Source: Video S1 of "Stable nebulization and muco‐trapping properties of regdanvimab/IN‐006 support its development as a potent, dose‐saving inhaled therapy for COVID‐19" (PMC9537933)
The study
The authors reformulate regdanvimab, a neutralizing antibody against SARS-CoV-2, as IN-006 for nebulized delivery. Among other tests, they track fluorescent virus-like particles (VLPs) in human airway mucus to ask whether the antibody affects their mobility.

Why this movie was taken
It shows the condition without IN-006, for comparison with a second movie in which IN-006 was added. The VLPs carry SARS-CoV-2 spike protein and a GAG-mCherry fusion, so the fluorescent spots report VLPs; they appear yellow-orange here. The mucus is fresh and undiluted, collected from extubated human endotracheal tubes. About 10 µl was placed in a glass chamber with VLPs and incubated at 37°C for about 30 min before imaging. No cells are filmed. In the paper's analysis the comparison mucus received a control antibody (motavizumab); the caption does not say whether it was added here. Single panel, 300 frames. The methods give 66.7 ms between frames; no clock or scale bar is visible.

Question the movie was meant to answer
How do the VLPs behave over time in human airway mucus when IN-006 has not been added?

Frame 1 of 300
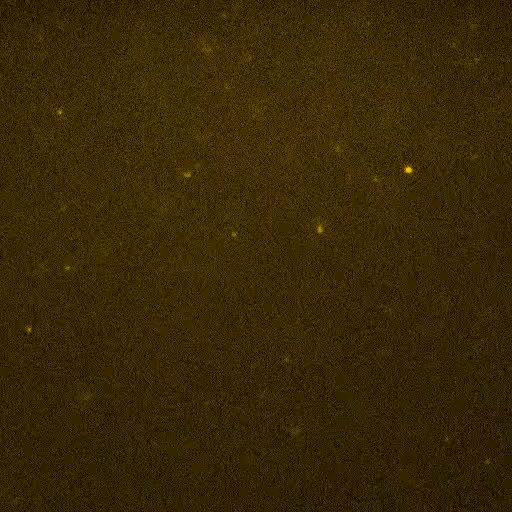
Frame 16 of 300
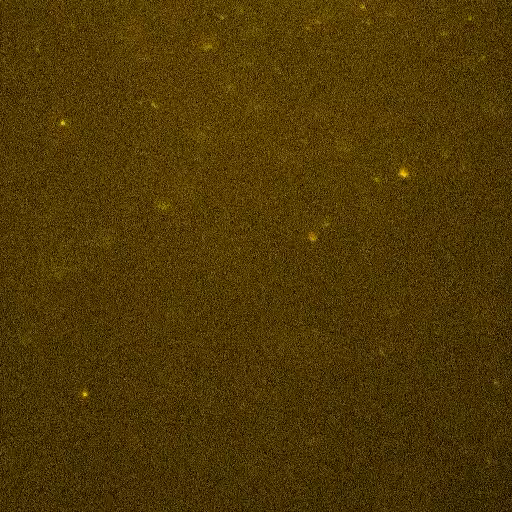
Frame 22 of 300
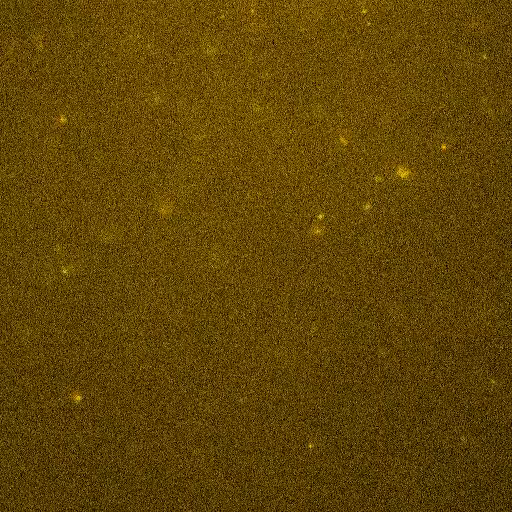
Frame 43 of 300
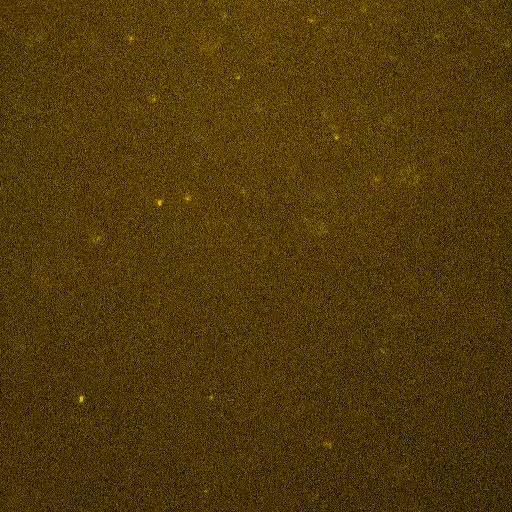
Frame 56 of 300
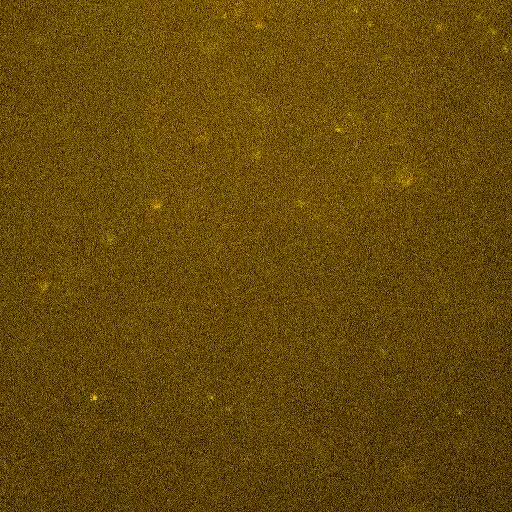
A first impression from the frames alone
The spots held most tightly are small and dim, while many bright spots roam. Seen: the longest stationary spots (the small one high in the field, its later right neighbour, the right-edge spot, the faint one beside the brightest particle) are dim, whereas several of the brightest spots wander or change focus. Established: purely steric restraint should hold larger particles more. Inference: if brightness tracks size, this inverse order favours adhesion of a subset, or a different object such as vesicles, debris or free GAG-mCherry bound to mucin. It could lower the apparent mobility of the comparison condition. Brightness also depends on focus and mCherry loading, so the ranking is approximate.

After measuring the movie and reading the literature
Dim held spots: largely a tracking-selection effect
In mucus without the antibody, the few sharp spots that stay put look dimmer than long-tracked roaming spots, but the difference in peak brightness disappears when short tracks are included, and although a smaller difference in total light remains, it cannot show that small particles are held most.

Said first: the tests that would settle this (VLP-free mucus, spike co-labelling, focus stacks) cannot be run on these movies, and one measurement, the flux gap, goes against my reading.

The first reader saw that spots held most tightly without IN-006 are dim while bright ones roam, and suggested that a small or different class of particle sticks to mucin.

In long tracks this is there. Frames appear to have been rescaled to their brightest pixel, so I divided by background. Of 76 tracks of 15 frames or more, 13, at 10 sites, are held; their median peak is 0.98 against 1.33 for the 63 mobile ones. Most jiggle more than injected static spots, as in a soft gel.

The ordering depends on which tracks are kept. With all tracks of five frames or more, compared at their sharpest moment, 31 held and 109 moving tracks have the same peak amplitude (1.04 v 1.03, p=0.35). Dim roamers are plentiful but brief: moving tracks of five to seven frames have median peak 0.93, those of 30 or more 1.43. Seven of seven blurred or ring-like objects that I listed keep their pattern through the movie, apart from one overrun by a mover early and one fading, with about twice the light of in-focus held spots. Whether they are VLPs or even in the mucus is untested. The brightest particle is itself confined for 37 frames. Among the 63 mobile tracks brightness does not predict mobility (rho 0.14). In Video S2 the correlation has the opposite sign, though that is another condition.

Against this, total fitted light stays lower in held spots, by 1.2-1.4 fold after matching for length and width (p=0.0009 or smaller), except at the tightest width cut, which has only four movers; and only 5 of 89 bright windows are still. Moving spots are blurred and probably need more light to be detected, which could produce this, but I did not test that. Simulations with independent brightness and mobility gave dimmer held medians in 8 of 8, yet seldom lacked bright held spots.

Brightness is a poor proxy for size: fluorochrome intensity need not correlate with Gag VLP size, and such preparations contain vesicles.

The paper's Figure 1 already shows 46% fast-moving particles in control mucus, so slower ones are known; I found no brightness analysis. A trapped subset, possibly defective virions, was proposed for swine influenza, two-class motion is known for HSV, and track-length bias is textbook.

Verdict: a real minority of held spots, of a known kind. Their lower peak brightness is selection; a modest flux gap is unexplained.

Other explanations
1. A lower-light subset (small VLPs, Gag vesicles, free Gag-mCherry, debris) is held by mucin: about 20%. For: flux gap, absence of bright sharp held spots among 10 long-track sites. Against: peak gap vanishes with short tracks; brighter persistent objects out of focus; one field. Decisive tests cannot be run here: VLP-free mucus, spike co-label, focus stacks.
2. Spots stuck to glass: about 8%. For: (376,179) is near the localisation floor. Against: most held spots jiggle (9, 13); persistent objects show a range of defocus (19).
3. Optics dust or hot pixels: about 3% for the sharp held spots; not excluded for the blurred ones. Patterns do not recur in Video S2, but that test is weak because chance matches there reach 0.47 (34). Appearance mid-movie and jiggle argue against it for sharp spots.
4. Frame autoscaling: rejected; gap remains after normalisation (6, 13).
5. Motion blur: consistent with wider movers (sigma 1.69 v 1.33), contributing as above; not separately tested.

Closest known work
All opened as passages, not in full.
PMC4198190, nearest: swine influenza in pig respiratory mucus, 70% trapped and the rest fast; suggests the trapped may be defective virions. Same idea of a different trapped subset; differs in virus, mucus and in having no brightness test in what I read.
PMC6764938: HSV in cervicovaginal mucus, freely diffusing v immobilised classes, few switches in 20 s, same frame interval; no brightness ranking in what I read.
PMC10966576: RSV in human airway mucus, strong variation within samples; no brightness ranking in what I read.
PMC5809147: Spot-On; movers leave focus and give short tracks, so length cut-offs bias against them; motion blur makes movers harder to detect. Same mechanism as proposed here, in nuclei.
PMC7077327: Gag-eGFP VLP preparations contain vesicles, and fluorochrome intensity need not correlate with particle size.
Left as new: only the unexplained flux gap.

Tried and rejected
Autoscaling as cause (6). Noise detections: inverted movie 0.02 v 15.9 per frame (8). Pure threshold loss of dim movers (9). Pseudoreplication, by merging sites (15). Held cut-off from 3 to 20 px2: gap stays (15). Lower detection threshold: short tracks stay dim (24). An earlier window count treated missing MSDs as not still; redone with a gap-safe step, result unchanged (24, 33). Fixed pattern against Video S2: uninformative (34). One script failed and was rerun (14, 19). Pixel size is not given, so no diffusion coefficients. Whether the blurred objects are VLPs is unknown.

